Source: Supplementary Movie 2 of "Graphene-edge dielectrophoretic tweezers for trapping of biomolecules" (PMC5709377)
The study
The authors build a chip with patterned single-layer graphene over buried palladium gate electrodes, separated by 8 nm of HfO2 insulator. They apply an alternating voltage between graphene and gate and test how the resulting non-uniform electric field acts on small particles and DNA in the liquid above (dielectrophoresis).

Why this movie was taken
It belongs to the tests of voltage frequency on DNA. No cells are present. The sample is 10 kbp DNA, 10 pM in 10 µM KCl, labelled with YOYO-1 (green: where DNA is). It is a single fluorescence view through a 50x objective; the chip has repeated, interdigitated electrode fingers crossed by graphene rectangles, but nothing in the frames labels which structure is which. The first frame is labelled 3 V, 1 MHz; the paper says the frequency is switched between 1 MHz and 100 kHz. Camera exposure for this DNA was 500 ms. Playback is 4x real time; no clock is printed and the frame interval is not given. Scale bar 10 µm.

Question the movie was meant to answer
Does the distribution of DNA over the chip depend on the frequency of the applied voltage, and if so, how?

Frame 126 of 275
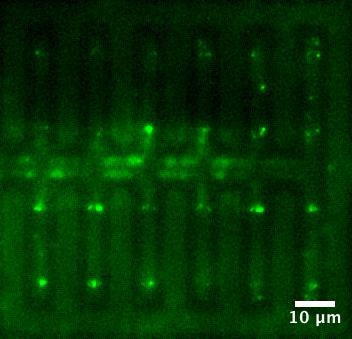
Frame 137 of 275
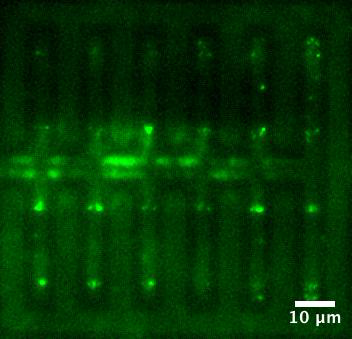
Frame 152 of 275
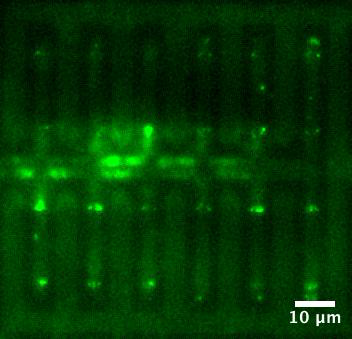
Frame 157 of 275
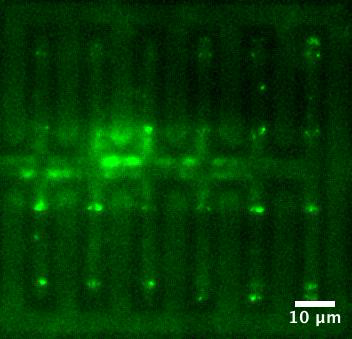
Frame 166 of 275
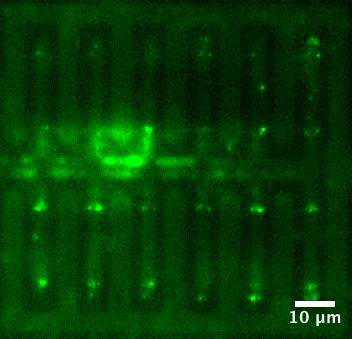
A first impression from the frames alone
One flow cell becomes far more heavily loaded than its nominally identical neighbours. Frames show DNA building up in one U-shaped to nearly closed loop, while equivalent units, including its mirror unit below the strip, stay much fainter. Position in the array alone does not explain this, because the end units do not win. Inference: local supply, an electrode flaw or a stronger local roll could choose the site. A more interesting possibility is self-amplification. From the stated 10 pM and 10 kbp, phosphate charge is about 0.2 µM against 10 µM KCl, so roughly fifty-fold local enrichment would make DNA charge comparable to the salt, before allowing for condensed counterions and YOYO-1. Concentrated DNA could then alter local conductivity and reshape the flow that collects it. The movie does not test this.

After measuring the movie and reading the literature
One chip cell collects most DNA
When the voltage frequency is lowered, one of twelve similar cells on the chip gathers about twice as much DNA signal as any other, and it leads from the first frames and fills at a nearly steady rate, so a local or flow asymmetry is more likely than a self-reinforcing process, though one episode cannot settle the cause.

At 1 MHz, DNA sits in short bars where the graphene edge crosses the gate fingers. At 100 kHz it spreads into bands and loops along the gate strip and around the inner contact tips. One of twelve such cells, above the strip between gate fingers 2 and 3, becomes the brightest and stays so at all 24 times checked. With local haze removed it reads 100, the next cell 47 and its mirror 35. The observation is confirmed, for one cell in one episode.

The cause cannot be decided here. The tests that would decide it, namely repeated switching, varied DNA and salt, and neutral tracers, are absent; the only companion movie shows beads without a 100 kHz phase.

What the time course does show limits the options. The cell leads from the first frames after the switch, before much DNA has gathered. Its gain is then nearly steady at about two counts per frame for sixty frames, while the other cells that I fitted bend over. Its growing dominance is mostly the neighbours levelling off. A plain exponential build-up is rejected for the whole cell, and the fit recognises artificial exponential growth passed through the same clipping. 

Several results go against a tidy story. The gap to the mirror cell does accelerate; the slopes creep from 1.83 to 2.27; and in unclipped pixels weak acceleration remains possible. The core of the loop over a short window does not separate the two models. A head start does not predict the final load in the other eleven cells, nor does DNA stored at bordering traps. Three cells had faster total gain early on. 

I favour a local asymmetry that existed before the switch, perhaps an edge defect or stuck aggregate at the right corner, where fluorescence largely survived the switch. That is inference, at about even odds; nothing visible marks the electrode as odd. Uneven supply and drift come next. Motion is leftward at 1 MHz and mainly upward at 100 kHz, which may break the mirror symmetry, but does not single out this cell. Self-amplification is a minority option, chiefly in the form of DNA lowering its own leakage.

The source paper explains the 100 kHz pattern as electroosmosis and prints this cell in Fig. 5b without remark; it mentions edge protrusions for uneven beads. The nearest paper I opened describes uneven dye accumulation from asymmetric flows on interdigitated electrodes. What remains is a modest, well-measured case: an immediate lead with steady filling, worth repeating on one chip to see whether the same cell wins.

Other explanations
R1. Drift and uneven supply alone, about 25%. For: background rises lower-left early and upper-left later; right-hand units empty first; at 1 MHz motion is leftward in 4 of 4 region-windows, and at 100 kHz mainly upward with little leftward part in 4 of 4 (lag 2), which could break the up-down mirror. Against: nothing in drift or supply singles out U3 over U1, U2 or U4. The estimates are coarse (3-4 px steps, some at the search limit, compression grid).
R2. Self-amplification by concentrated DNA, about 12%. For: the U3-minus-mirror gap accelerates (AIC 212 linear, 167 quadratic); U3's 15-frame slopes creep up, 1.83, 2.03, 2.14, 2.27; with unclipped pixels curvature is +0.0024, interval -0.0005 to 0.0053, so weak acceleration is not excluded. In the short window 103-135 the core bar does not separate linear from exponential (151.4 v 150.2). Against: lead precedes enrichment, no exponential rise in the whole cell, and the gap accelerates because the mirror levels off, not because U3 speeds up much. Feedback on leakage, rather than on inflow, fits the data and was not tested.
R3. Chance or an unidentified flow state, about 12%.
R4. Optical or display artefact, about 1%: the effect follows the frequency switch, is ordinary at 1 MHz, and survives haze subtraction.

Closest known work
Nearest opened: PMC7235070 (passages). Dyes on interdigitated electrodes accumulate unevenly through dielectrophoresis plus AC electroosmosis, with asymmetric flows from connection pads. Same kind of cause; different analyte and electrodes. What is left here is the time course in one DNA episode: an immediate lead, steady gain, and neighbours that level off.
PMC5709377 (source, opened): same event in Fig. 5b, unequal loading not discussed.
PMC12412179 (opened, passages): electroosmotic rolls collect beads over electrodes by frequency; no competition among identical units in what I read.
PMC5899125 (opened, passages): frequency-switched DNA loading between parallel plates; no such cells in what I read.
PMC12566736 (search entry, not opened): nanoparticles over interdigitated electrodes.
Searches for DNA-conductivity feedback found no match in titles and abstracts of open papers; older electrokinetics journals are poorly covered.

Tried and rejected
- My first draft said that the drift is left and up throughout and used it as part of the main cause. A finer check shows mainly upward motion at 100 kHz and leftward at 1 MHz, so drift is now a separate rival.
- The first velocity estimate gave 7-8 px peaks that suggest the compression block grid and was discarded.
- The fall of U3 after frame 170 as evidence against amplification: weakened, since after haze subtraction it is 103 at 170, 95 at 190 and 76 at 198, and falling supply would do the same.
- Stored DNA at bordering sites as predictor: failed.
- Right-edge tracking of the released cloud: failed after about frame 205.
- Absolute concentration: not measurable, unknown gamma and calibration.

